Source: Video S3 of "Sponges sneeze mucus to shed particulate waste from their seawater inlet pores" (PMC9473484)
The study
The authors use time-lapse photography and measurements of collected particles to study how marine sponges handle solid waste, mainly in the Caribbean tube sponge Aplysina archeri. Sponges draw water in through small pores (ostia) and release it through larger openings (oscula).

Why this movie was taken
It accompanies the main time lapses and looks at small reef animals living in or on various sponge species. It is a compilation of separate clips, filmed on the reef or in aquaria, some taken from the film Slow Life (BioQuest Studios). A banner at the bottom gives camera, acquisition rate, playback rate, region and species for each clip. The first clip is headed "Critters living in sponge oscula" and labelled Scopalina ruetzleri; the last is labelled Halisarca caerulea. Both are from the Southern Caribbean, taken with an Olympus Tough TG-5 at 1 frame per min. Across clips the rate is 0.5–1 image per min, played at 24 fps. No fluorescent marker is described; colours are those of the photographs. Scale differs by clip: bar 0.63 mm in the first, 0.54 mm printed in the last.

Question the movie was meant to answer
What, if anything, do animals associated with sponges do on the sponge surface, and how do they relate to the material found there?

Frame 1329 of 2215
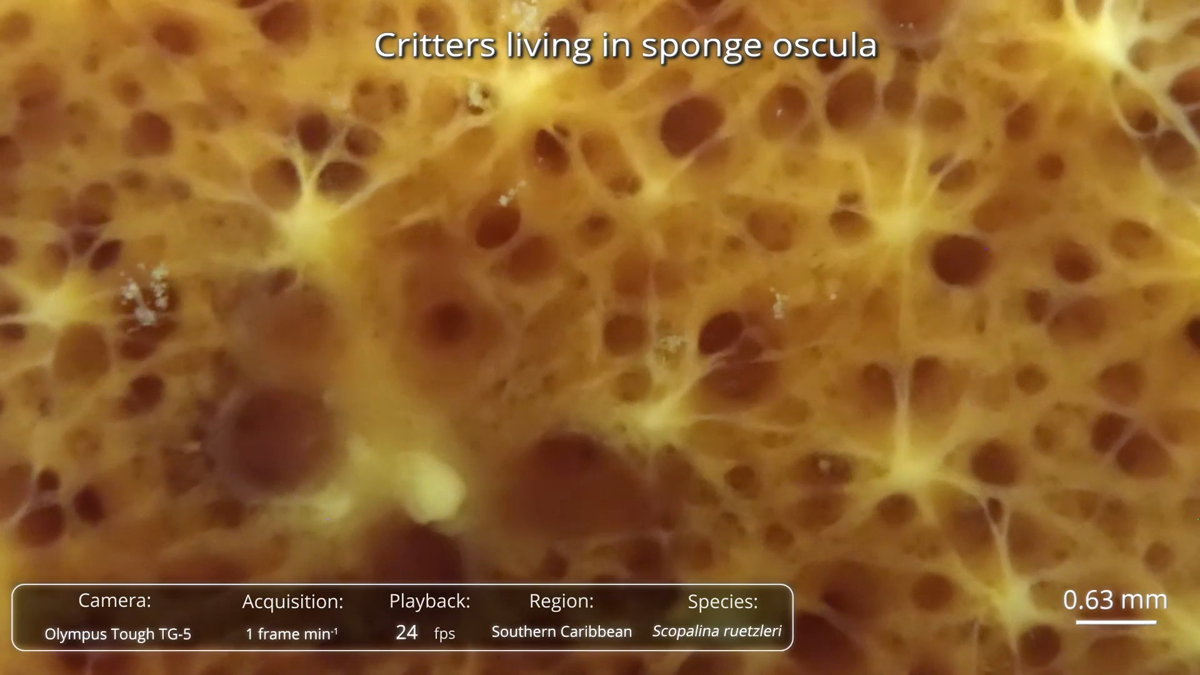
The living surface of *Scopalina ruetzleri* is a thin skin of flattened pinacocytes held up like a tent by small peaks (conules). Pale strands fan out from each peak, probably skeletal fibres and tissue tracts carrying the tension. Between them lie many rounded dark areas, mostly a few tenths of a millimetre wide. In sponges generally, ostia are only tens of micrometres across, so most of these are probably canals and cavities seen through the skin or through gaps in it. The larger dark areas, about a millimetre wide and beside a raised pale lobe, may be oscula or exhalant canals, but a still cannot show flow direction.

In sponges generally, flagellated choanocytes drive water from ostia through filtering chambers and out of the oscula. Particles too large or inedible must be kept out or removed, and the outer surface is one place they can collect. The clip asks whether small resident animals use that material.

At this moment the skin is spread and many dark areas look open. Loose clumps of pale grains sit on it, the clearest over a dark cavity beside a conule. They could be mucus-bound waste or settled sediment; their movement may help decide. I cannot identify an associated animal yet.

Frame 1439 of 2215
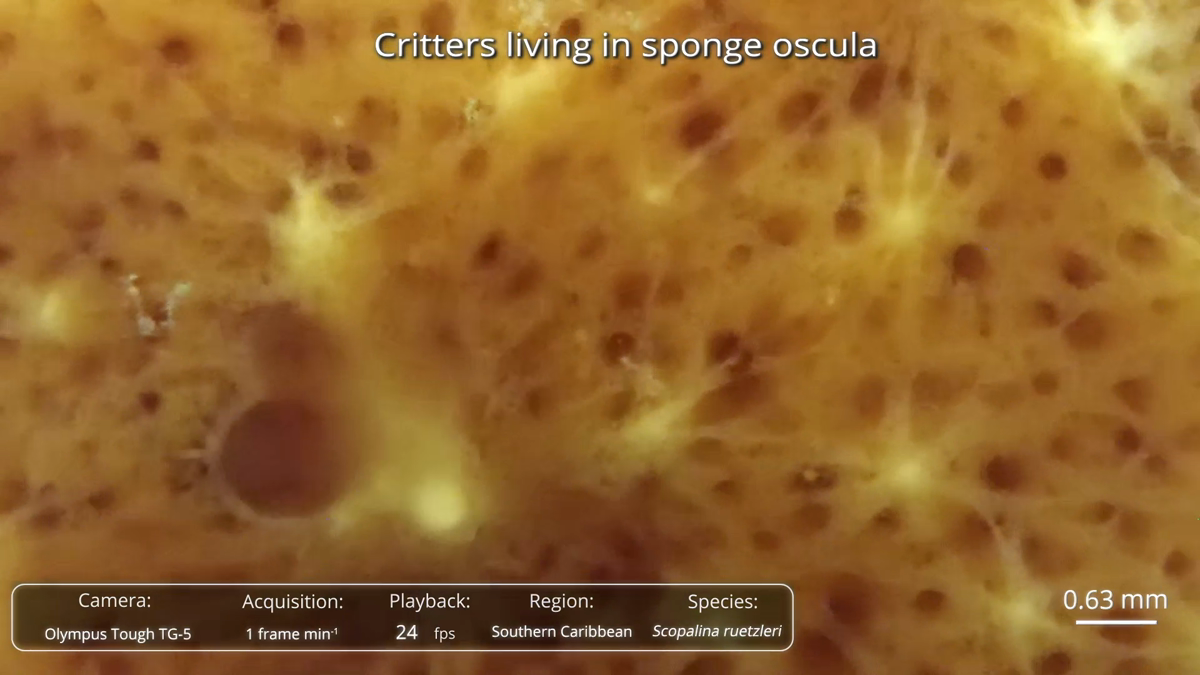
The sponge first inflated its outflow region, then contracted across the whole visible surface. Beside the pale lobe, the translucent rims of the large openings billowed into thin-walled domes by about frame 1366 and stayed swollen to 1437, which strengthens the case for oscula or exhalant chambers. The lobe was pushed outward at the edge of the spreading clear film and was back as a dense knot by 1439, so it is probably contractile oscular tissue.

The contraction was abrupt, beginning only after 1437, within two nominal minutes. The domes collapsed, leaving one rounded opening, and most dark spaces narrowed while the conules held their places, presumably anchored by skeleton. In other sponges, contractile pinacocytes drive such closures; flow is not visible here.

Inside the largest opening a whitish, oval, translucent body about 0.6-0.9 mm long came and went (1345-1349, 1369-1389, 1401-1409, 1425). It may be the resident the authors' heading announces, but mucus or a folded membrane is possible. It was not seen to touch surface material. One small clump crossed the skin and was gone by 1384; the largest stayed near its conule.

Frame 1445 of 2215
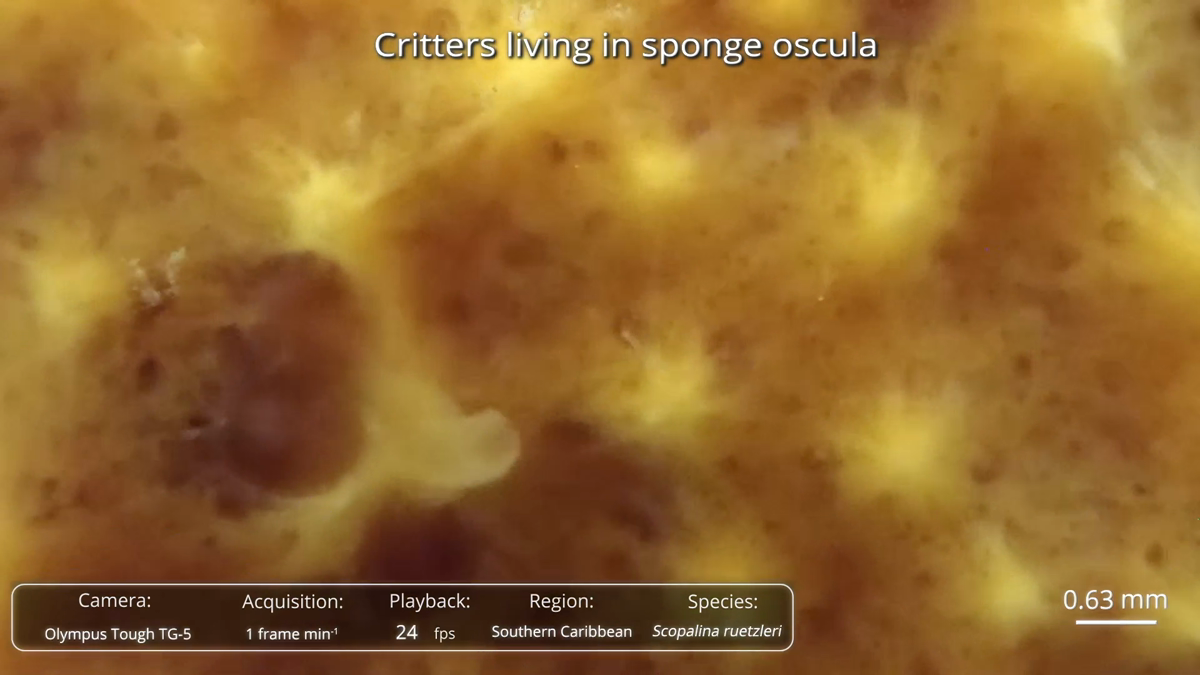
The sponge's contraction deepened sharply over these six frames, about six minutes. Most of the dark spaces that were still open at 1439 have shrunk to specks or vanished, so the main closure came now rather than in the earlier interval. The skin has probably sunk between the conules, which stand out as broad pale peaks above shaded hollows. Focus has shifted, but fine pores beside the outflow region are still sharp, so blur alone cannot explain the loss.

The crisp-rimmed circle has given way to a broad, veiled hollow nearly 2 mm long, and the neighbouring knot has become a blunt, translucent finger. This suggests a soft oscular membrane or chimney that refolds as internal pressure falls. Contracting pinacocytes could close the inflow and squeeze water from the canals, though flow is not visible.

The V-shaped clump kept its form and moved only slightly, as expected for material stuck to moving skin. No animal is identifiable.

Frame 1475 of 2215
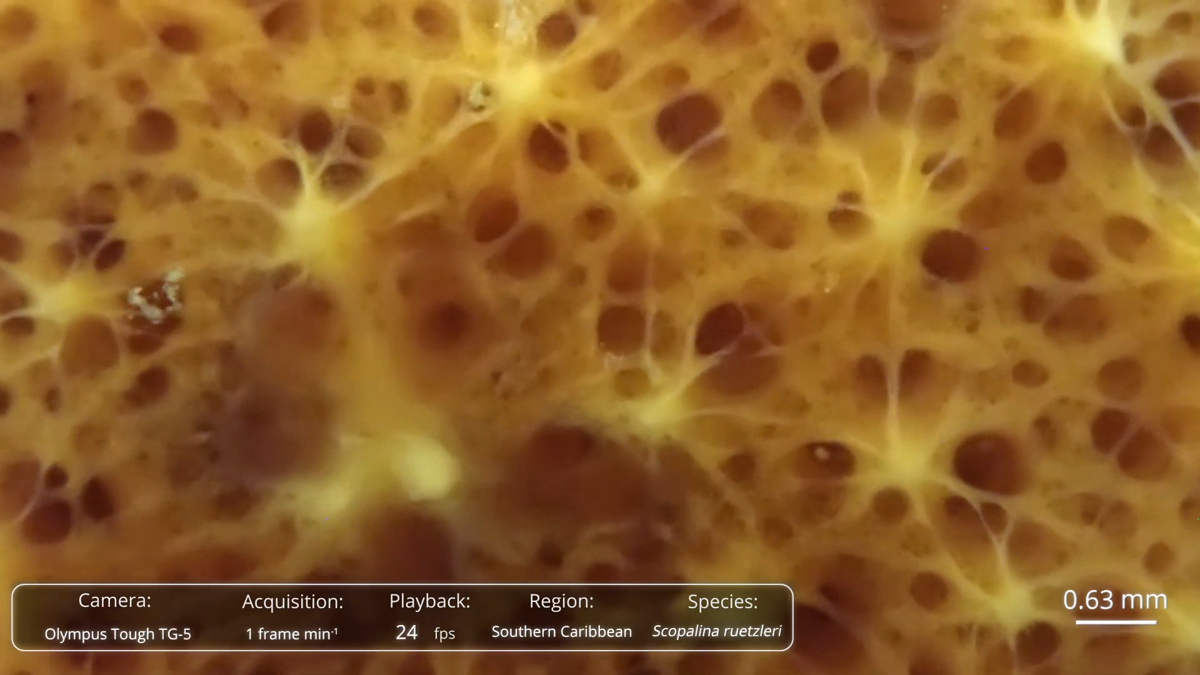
The sponge relaxed and reopened, so the closure was one brief phase of a contraction cycle. Dark spaces began returning within about five minutes and most were wide by 1460, with only slow widening after that. Many came back in their earlier places and the strands fanning from the conules drew taut again, as expected if contractile pinacocytes let go and the thin skin re-spread over fixed canals and supports.

The outflow region lagged. Its broad hollow crumpled into wrinkled film by 1450 and the finger shrank to a dense knob. The film smoothed from about 1461, but the thin-walled domes that stood at 1437 have not re-formed and the knob stays compact, much as at the start of the clip. The hollow at 1445 was therefore probably still distended, not deflated as I suggested. Contraction may have pushed water into it before it emptied; resumed pumping has not yet visibly re-inflated it, and flow cannot be seen.

The main clump stayed beside its conule as a cavity reopened next to it, so this cycle did not dislodge it. I cannot identify an animal in this interval.

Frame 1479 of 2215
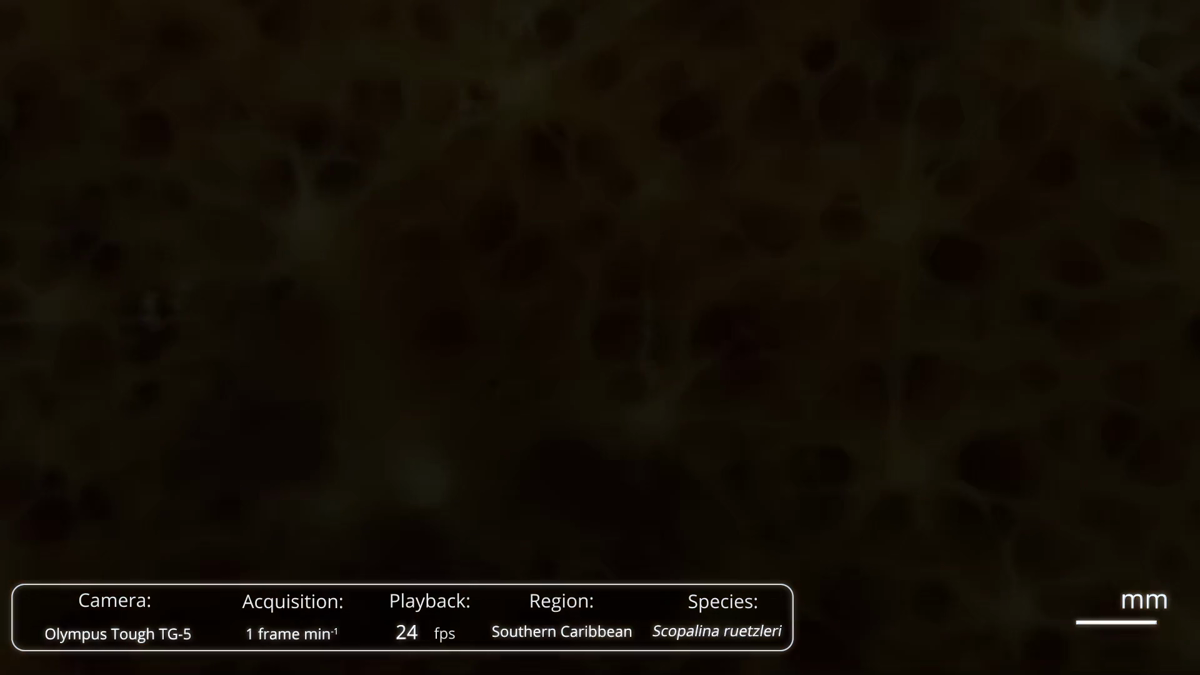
The sponge held its reopened state as this clip ended. The darkening is an editing fade, not a tissue response: the whole view dims together, and the dark spaces that can still be made out keep the size and place they had at 1475. The outflow region is still small, with a compact pale knob and no inflated domes, so the surface pinacocytes had probably relaxed before the outflow membranes were blown up again. No new contraction starts in these last few minutes.

The sponge closed and reopened once, within about half an hour. I called this part of a contraction cycle, but a single event cannot show whether it is rhythmic or a response to something such as irritation or sediment.

The main clump is still beside its conule, so this contraction did not clear it. The whitish body seen earlier inside the largest opening is not visible now, and nothing in the clip shows it using such material.

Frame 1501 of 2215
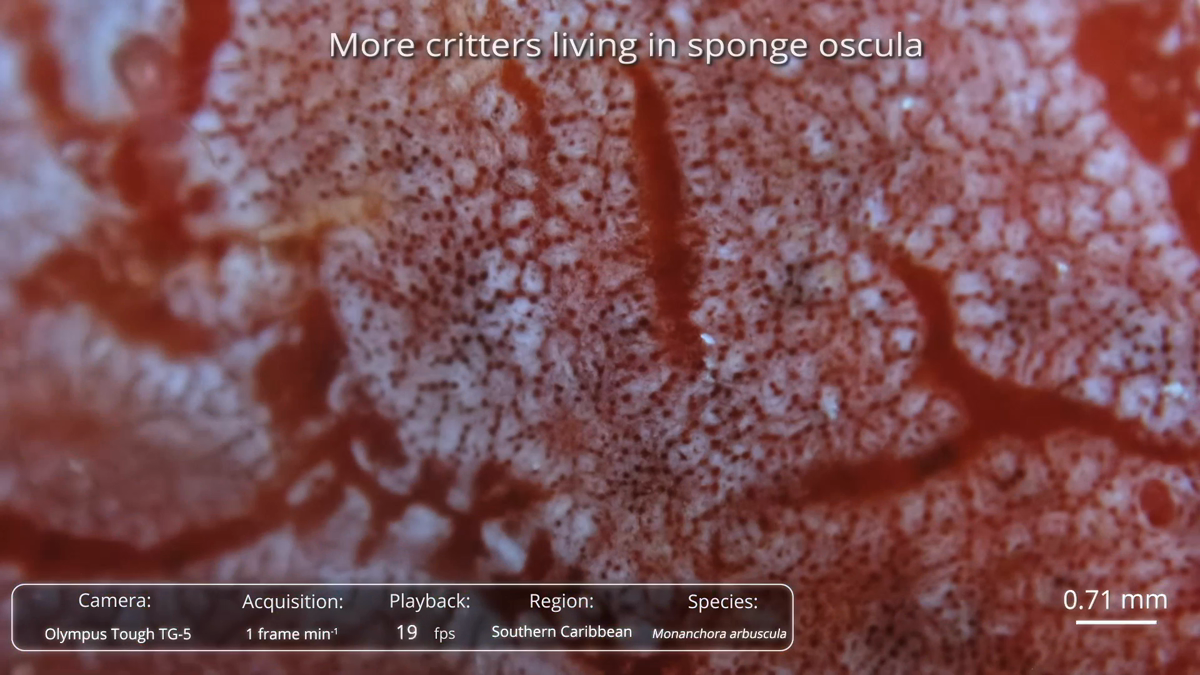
A different sponge, the encrusting *Monanchora arbuscula*, is now in view, so the changes since 1479 are a cut between animals, not a response of *Scopalina*. Its tissue is divided into broad pale fields by dense, branching bands about 0.3 mm wide. The fields are peppered with dark spots some 60-80 µm across, wide enough to be pores or small canal mouths. In this species, wide surface canals beneath thin membrane converge on the oscula. The pale fields may be the floors of such canals, with small exhalant canals opening into them and the bands as thicker tissue between. Alternatively, the spots are ostia and the bands are canals. Flow direction would help decide.

The spots and bands keep their form from 1497 to 1501, roughly three minutes at the stated rates, so no contraction is evident. Tiny bright flecks, probably sediment or spicules, rest at one band's tip. Rounded bodies near the margins could be tissue or residents; I cannot yet identify an animal.

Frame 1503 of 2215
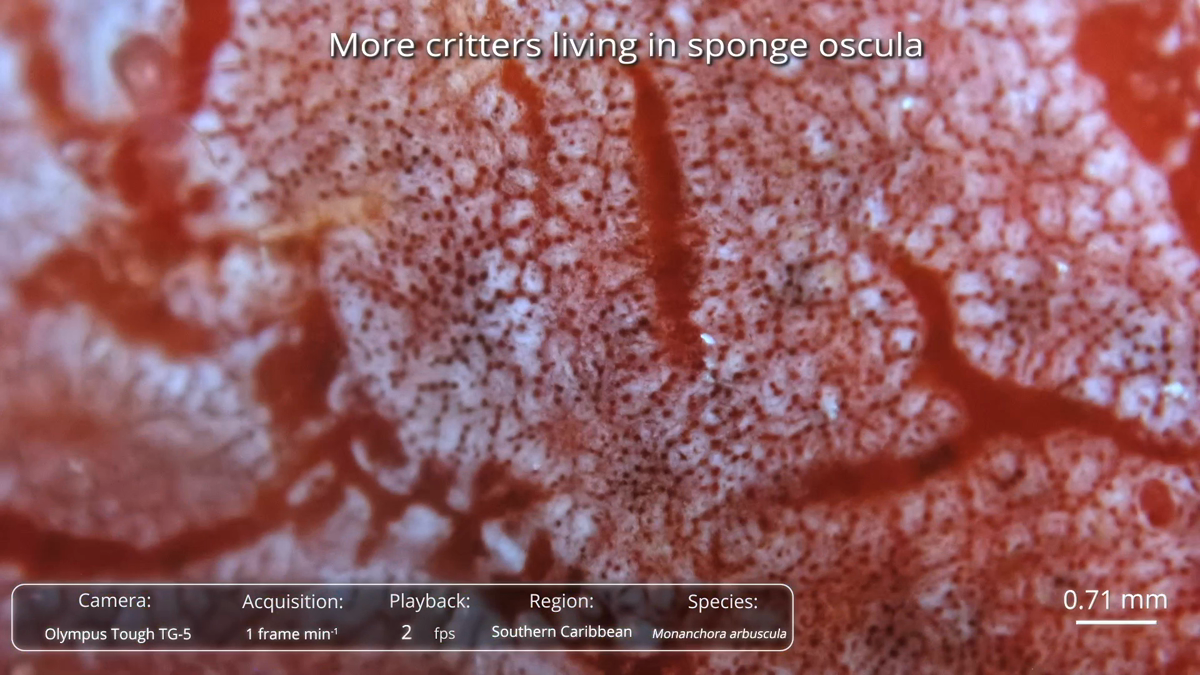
*Monanchora* shows no detectable response here. The bands, the small dark spots in the pale fields and the pale tissue islands along the branching margin all keep their shape and place, and the bright flecks still rest at the tip of the same band. The overall brightening is the clip finishing its fade-in, not tissue changing opacity or expanding.

This stillness says little about physiology. The playback rate on the banner has dropped from 19 to 2 photos per second, so these two frames probably show the same photograph, or photos a minute apart at most. A sponge contraction, which took minutes in *Scopalina*, would barely register, and pumping cannot be judged from a still surface.

The slowdown may be meant to make a fast-moving resident visible, but I cannot yet identify one, and it remains open whether the bands are canals or thicker tissue.

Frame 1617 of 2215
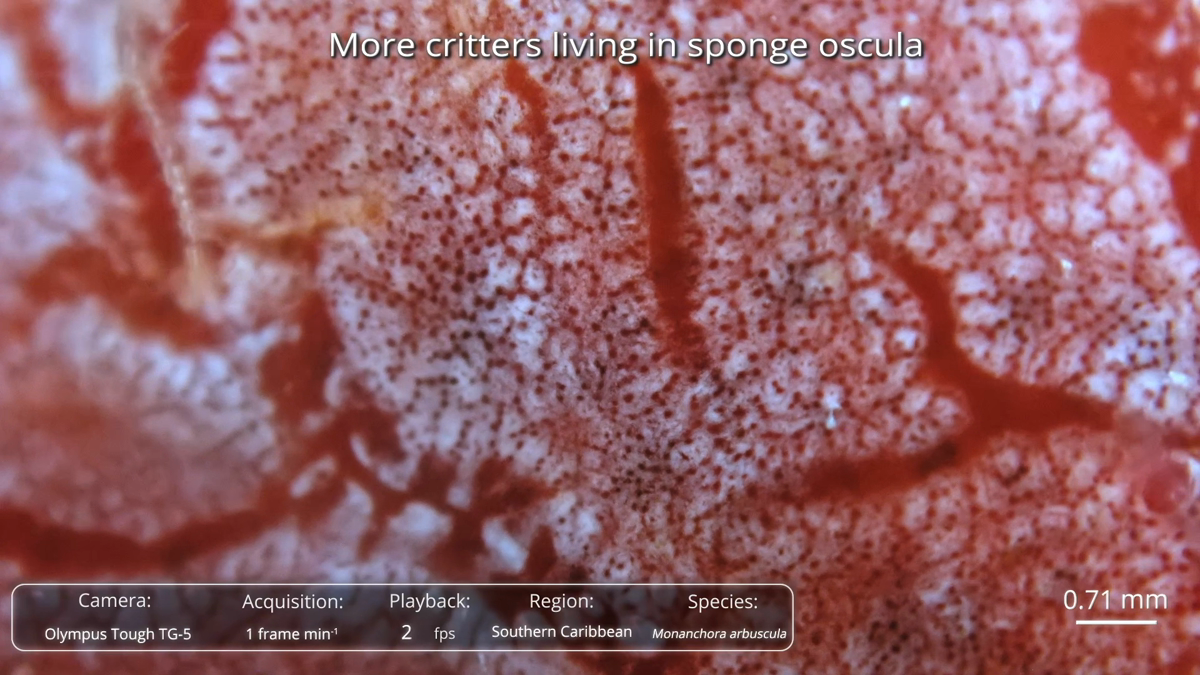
Slender, soft bodies repeatedly reach from two of *Monanchora*'s outflow openings and withdraw, the first convincing candidates for resident animals in this clip. A streaked, translucent tube ending in a pale tip first projects at 1533, then lies roughly 5 mm across the central field at 1549-1553, and by the next photo is only a fan at its base. A shorter, similar body leans from the second opening at 1557-1561. At 1609-1617 a beaded strand over 2 mm long, in two successive photos, hangs from the first opening and ends in a similar pale tip.

The beading suggests a worm or brittle star arm, and the authors' slowed playback here fits animals of interest. Thin oscular chimneys bent by surge remain the main alternative for the smooth tubes. Both openings lie over or beside bands, so the bands now look more like exhalant canals and the spots more like ostia, reversing my earlier preference.

The bright flecks stay at the band tip through 1553, while the tube lies across that band about 1.4 mm away, and are gone in the next photo, as it withdraws. The animal or a surge could have swept them off; contact was not captured. The spots stay open over about a quarter of an hour, so there is no general contraction.

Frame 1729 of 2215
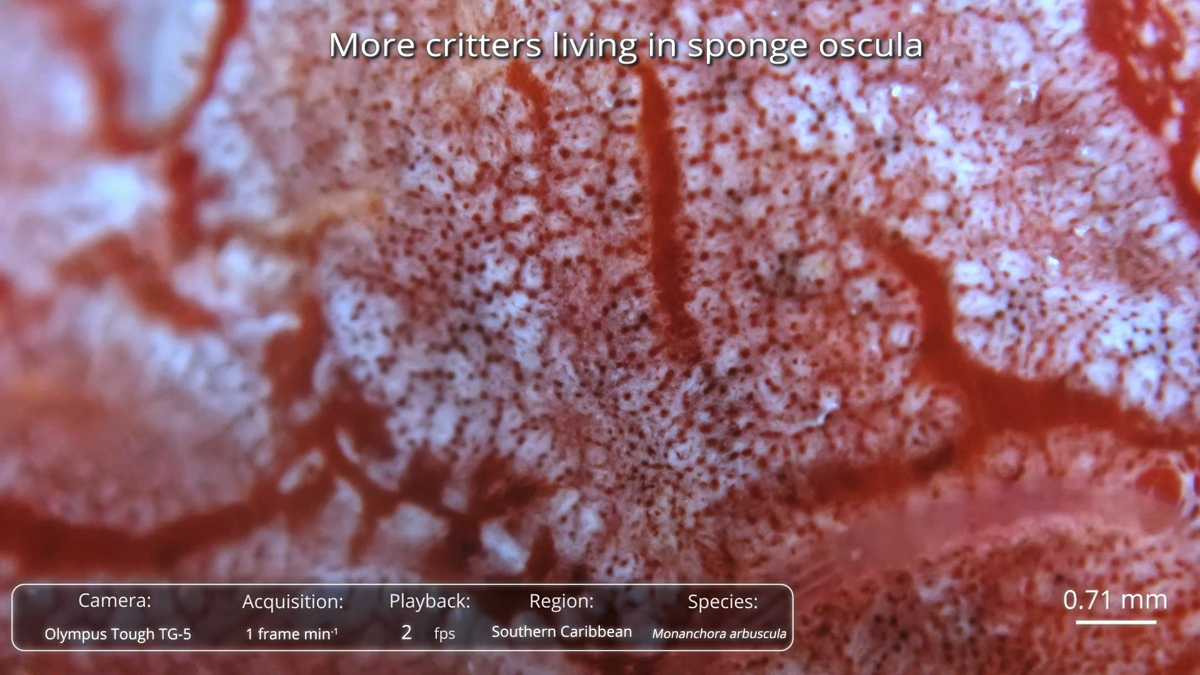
The slender associate's appearance was brief: its beaded strand is gone by 1625, so it was out for only a few minutes. I cannot see it carrying anything away, and the sponge shows no immediate general closure. The second opening stays busy: pale, grainy material or a soft body sits over it at 1641-1645 and 1673, which could be an animal's tip or expelled waste.

Over about an hour, the sponge slowly remodels its surface. The band beside the outflow ring loses about half its width, mostly between 1637 and 1677, nominally some 40 minutes, while the thin membrane around it probably re-spreads. The spots in one outer field become smaller or fainter by 1692, but those in the central field stay open. This looks like a local adjustment, perhaps by contractile pinacocytes, and fits bands that are deformable canals, although tissue moving out of them could look the same.

A streaked, translucent tube about 3 mm long extends from the second opening between 1710 and 1729. It grows from a stub to full length over a few photos, has a pale tip early on and resembles the tube that came out of the other opening. That makes an extending resident at least as likely as an oscular chimney bent flat by surge.

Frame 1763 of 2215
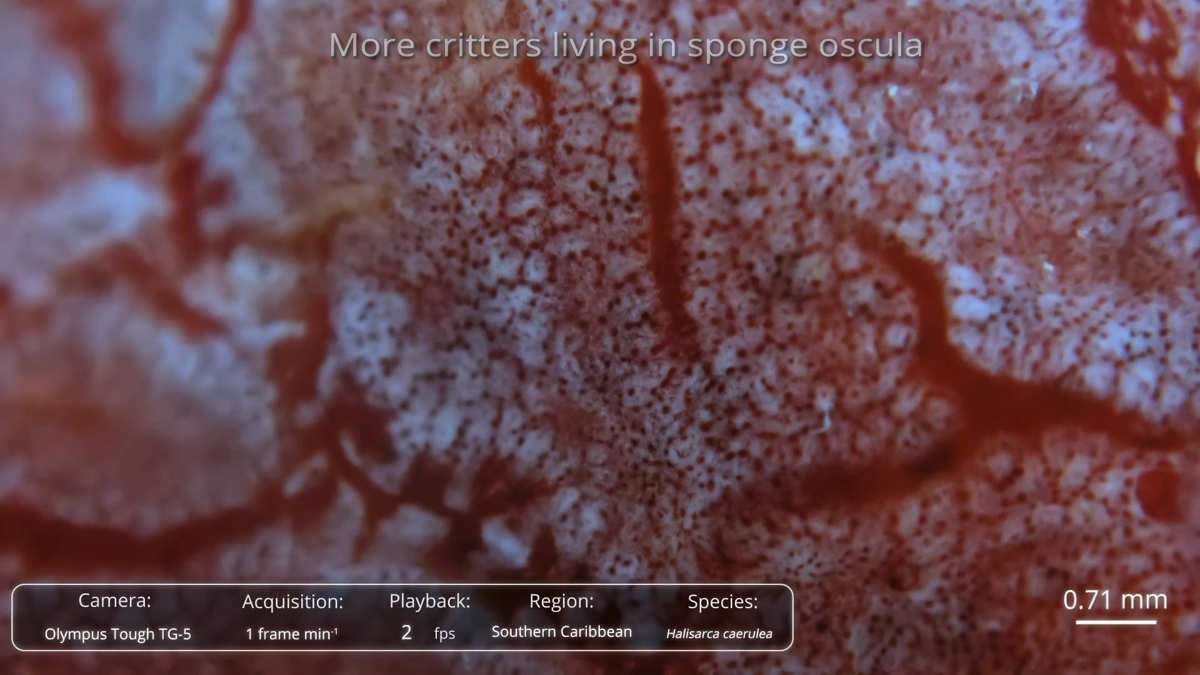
*Monanchora*'s surface is cleared of the translucent tube within a minute or two, while the opening at the tube's end remains. The tube shifts but stays joined to that opening until 1741; by 1746 only a faint veil and a pale rim are left, and by 1752 a dark hole about half a millimetre wide stands alone over undisturbed, spotted tissue. A resident pulling back into the osculum would do this, and would match the earlier tubes and strand that came and went between single photos. A soft oscular chimney raised by surge, now seen end-on, could also look like this, but a 3 mm chimney standing over the hole should leave more than a faint veil. The frames do not settle it.

Elsewhere the bands and spots hold steady, so no general contraction occurs. One pale fleck on the central field pivots early and then stays put, probably loose debris nudged by current or by the passing body.

The *Halisarca* label appears while the same tissue is still in view, so it announces the next clip.

